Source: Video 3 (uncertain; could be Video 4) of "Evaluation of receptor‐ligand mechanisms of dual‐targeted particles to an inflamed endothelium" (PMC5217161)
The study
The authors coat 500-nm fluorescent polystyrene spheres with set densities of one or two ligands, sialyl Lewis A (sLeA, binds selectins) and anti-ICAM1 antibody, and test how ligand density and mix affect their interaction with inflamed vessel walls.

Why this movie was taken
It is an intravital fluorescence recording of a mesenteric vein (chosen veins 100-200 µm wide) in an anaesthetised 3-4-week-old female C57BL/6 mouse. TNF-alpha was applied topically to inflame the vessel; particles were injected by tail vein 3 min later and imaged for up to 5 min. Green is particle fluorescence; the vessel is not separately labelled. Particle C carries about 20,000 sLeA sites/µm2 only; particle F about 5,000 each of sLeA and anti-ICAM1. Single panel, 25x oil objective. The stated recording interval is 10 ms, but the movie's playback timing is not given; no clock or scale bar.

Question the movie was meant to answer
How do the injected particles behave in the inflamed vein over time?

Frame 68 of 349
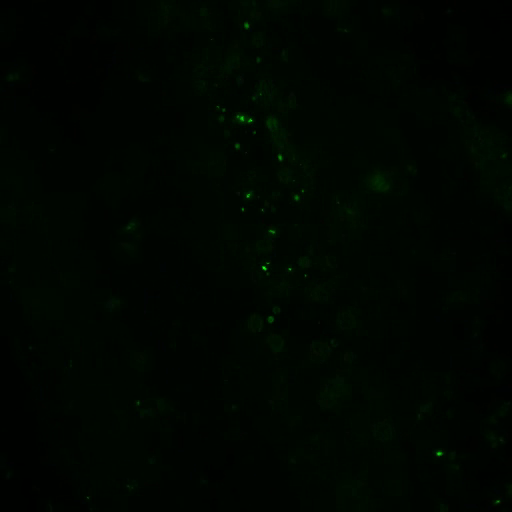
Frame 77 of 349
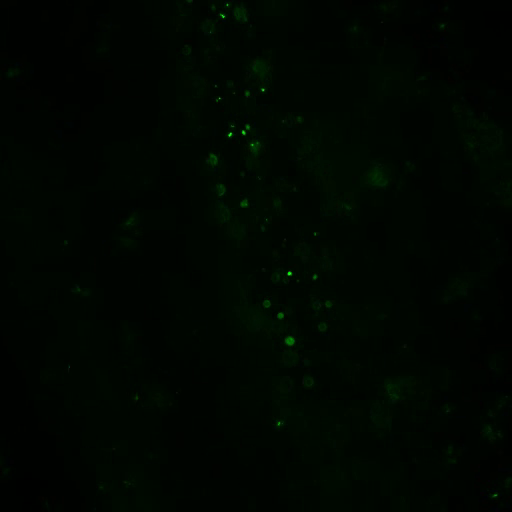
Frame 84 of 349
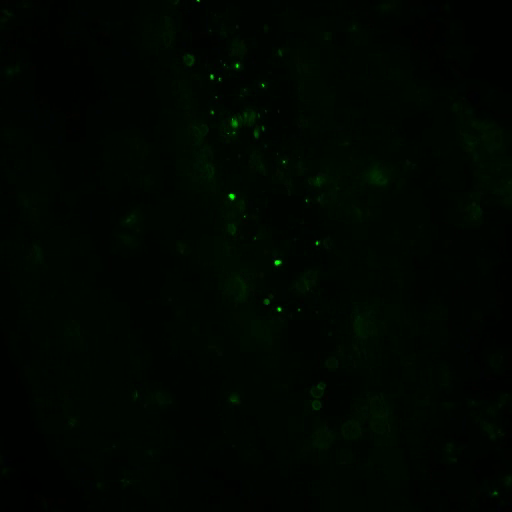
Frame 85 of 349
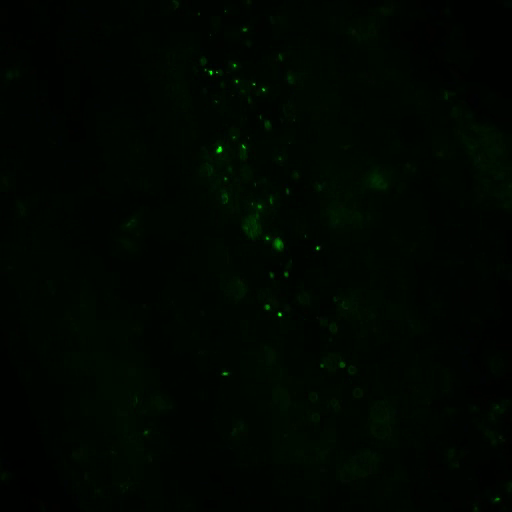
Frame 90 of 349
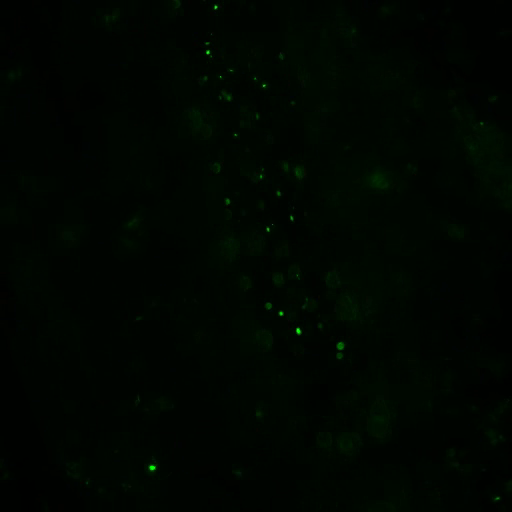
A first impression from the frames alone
Passing particles change from points to axial streaks, suggesting flow speeds up and affecting the apparent fall in delivery. Seen: at 68-121 most in-focus particles are compact, although the notes found most were in transit. Short axial streaks appear at about 129, and from about 188 most passing particles in the sampled images are faint, longer streaks. Bound spheres stay compact in the same images and do not clearly brighten, so a longer exposure is not the obvious cause. Inference: the vein may flow faster late than early, for example by recovering from a low-flow state or by vasodilation. Two consequences follow. Streaked particles are dimmer and easier to miss, so part of the fall in passing particles may be lost detection rather than lower supply. Rising wall shear could also help explain why the bound number levels off near 130. Alternatives are a changed exposure or frame rate, or a focal plane moving toward the fast midstream.

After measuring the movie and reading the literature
Particle streaks lengthen, but focus also changes
In one recording of an inflamed mouse vein, passing particles blur into longer streaks as time goes on, but the microscope's focus also changes, so the recording cannot show whether blood flow sped up.

The decisive test could not be run: the movie carries no focal depth, exposure time or clock, so streak length cannot be turned into blood speed at a fixed depth. The available proxy, brightness of bound spheres, only weakly tracks streaking frame by frame (rho -0.12, p 0.06).

The change itself is real in this one recording. Among free particles, 6% of 266 are streaked at frames 80-119, 44% of 353 at 210-295 and 38% of 137 at 305-349; median length goes from 1.4 to 4.7 to 4.2 pixels. Streaks are a majority only in the central lane at 210-295 (57% of 184), and there is no further trend within 200-349. Bound spheres stay compact and dim slightly, while passing particles keep their total light, so longer exposure or compression is unlikely.

Why the streaks lengthen is not settled. A streak reports speed in the layer in focus, and blood is slow near the wall. The view was being refocused early: 3 of 4 followed spheres sharpen by about frame 120 and the fourth blurs, the in-focus band widens, and the lumen turns from hazy to dark with sharp edges. Later, two of the four lose about half their light while streaks are longest and then recover, but the other two dip only about 20%, and the dimmed spheres do not widen. A late focus excursion is therefore possible, not shown.

A modest speed-up also remains possible. Free-particle streaks at 305-349 are 1.25-1.35 times longer than at 126-199. Against this, the excess disappears within error when all passing particles are used (3.0, 2.7 and 3.2 pixels) and is uncertain in the lower vein. Rolling particles are not clearly commoner early, though lane matching is a blunt test when particles are crowded.

Lost detection explains a minority of the fall in passing particles. Smearing early spots by 3-6 pixels loses 8-25%, against a fall from about 33 to 9 per frame. Whether shear limits binding was not tested.

Three of four other movies measured show some rise, one irregular with its own focus change, and one is flat. The source's in vivo figures, 2 to 4, and its supplement give binding and rolling, not flow over time. In rat mesenteric venules, red-cell velocity fell with time. This is best filed as a probable focus confound, at about even odds, and a caution for counting particles.

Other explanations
Real flow acceleration (about 30% as the main cause). For: free-spot L at 305-349 (3.7-4.8) lies above 126-146 (2.7-3.6) and barely meets 160-199 (2.8-3.7). Against: with all passing spots, L is 3.0, 2.7 and 3.2 px with overlapping intervals, so the residual depends on lane exclusion; the lower vein alone also overlaps (2.5-3.0 vs 3.9, interval 2.7-4.6); streaked fractions at 160-199 and 305-349 overlap; streaking falls back at the end; s006 shows no rise. Untested: exposure, depth, clock.

Change in the mix of slow and fast particles, including rollers (about 15%). For: a slow upward tail of about 5-25 px per frame, and the paper reports rolling. Against: lane matching minus chance is 0.07, 0.17, 0.29, 0.18, 0.24, 0.17 and 0.00 by 40-frame bins, not highest early, and the rise survives exclusion. Exclusion is imperfect: chance matching is 0.21-0.57, so it removes many true passers when particles are dense.

Longer exposure or detector/compression effect (about 5%). Against: fixed spots stay compact and do not brighten; free spots keep integrated intensity; with peak >30 the rise remains (0.05 to 0.38). No metadata were available.

Lost detection of streaks: partial. Smearing 150 early spots by 0, 3, 6, 9, 12 px left 145, 133, 109, 80, 60 detected; with the peak cut also applied 143, 126, 81, 58, 44. At 3-6 px the loss is 8-25%, while passing detections fall from 32.7 to 8.7 per frame, so it is a minority of the fall. It was tested on a clean background, so it may understate or overstate the loss. Depth and clearance were not separated.

Rising shear limiting binding: not tested.

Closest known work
Nearest opened: PMC5217161 (the source), same recordings; it reports rolling and firm adhesion, not passing-particle streaks over time.

Nearest opened outside paper: PMC7807763 (passages). Red-cell velocity in rat mesenteric venules by high-speed video fell progressively after LPS and also after saline. Same tissue; different species, stimulus and method, opposite direction to the proposed speed-up.

Not opened, seen only as search openings: PMC9630545, particle velocimetry with axial position from sharpness in vitro, the depth control missing here; PMC7237145, targeted nanoparticles under high wall shear.

What is left as new: only the description that streaks lengthen within this recording. Five searches found no such report, which is weak evidence of absence.

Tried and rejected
Speed of fast particles from frame-to-frame matching: only a slow tail is visible above background. Fixed-coordinate readings of bound spheres failed because of drift, so spheres were linked; b1 was lost near frame 206 in a check and its later values come from a check. The focus-binned table crashed. The first follow script crashed and the first other-movie script gave no output; both were rerun. Late defocus as the full cause was not upheld: sphere widths do not grow during the dip. Rolling as the cause of early compactness was not supported.

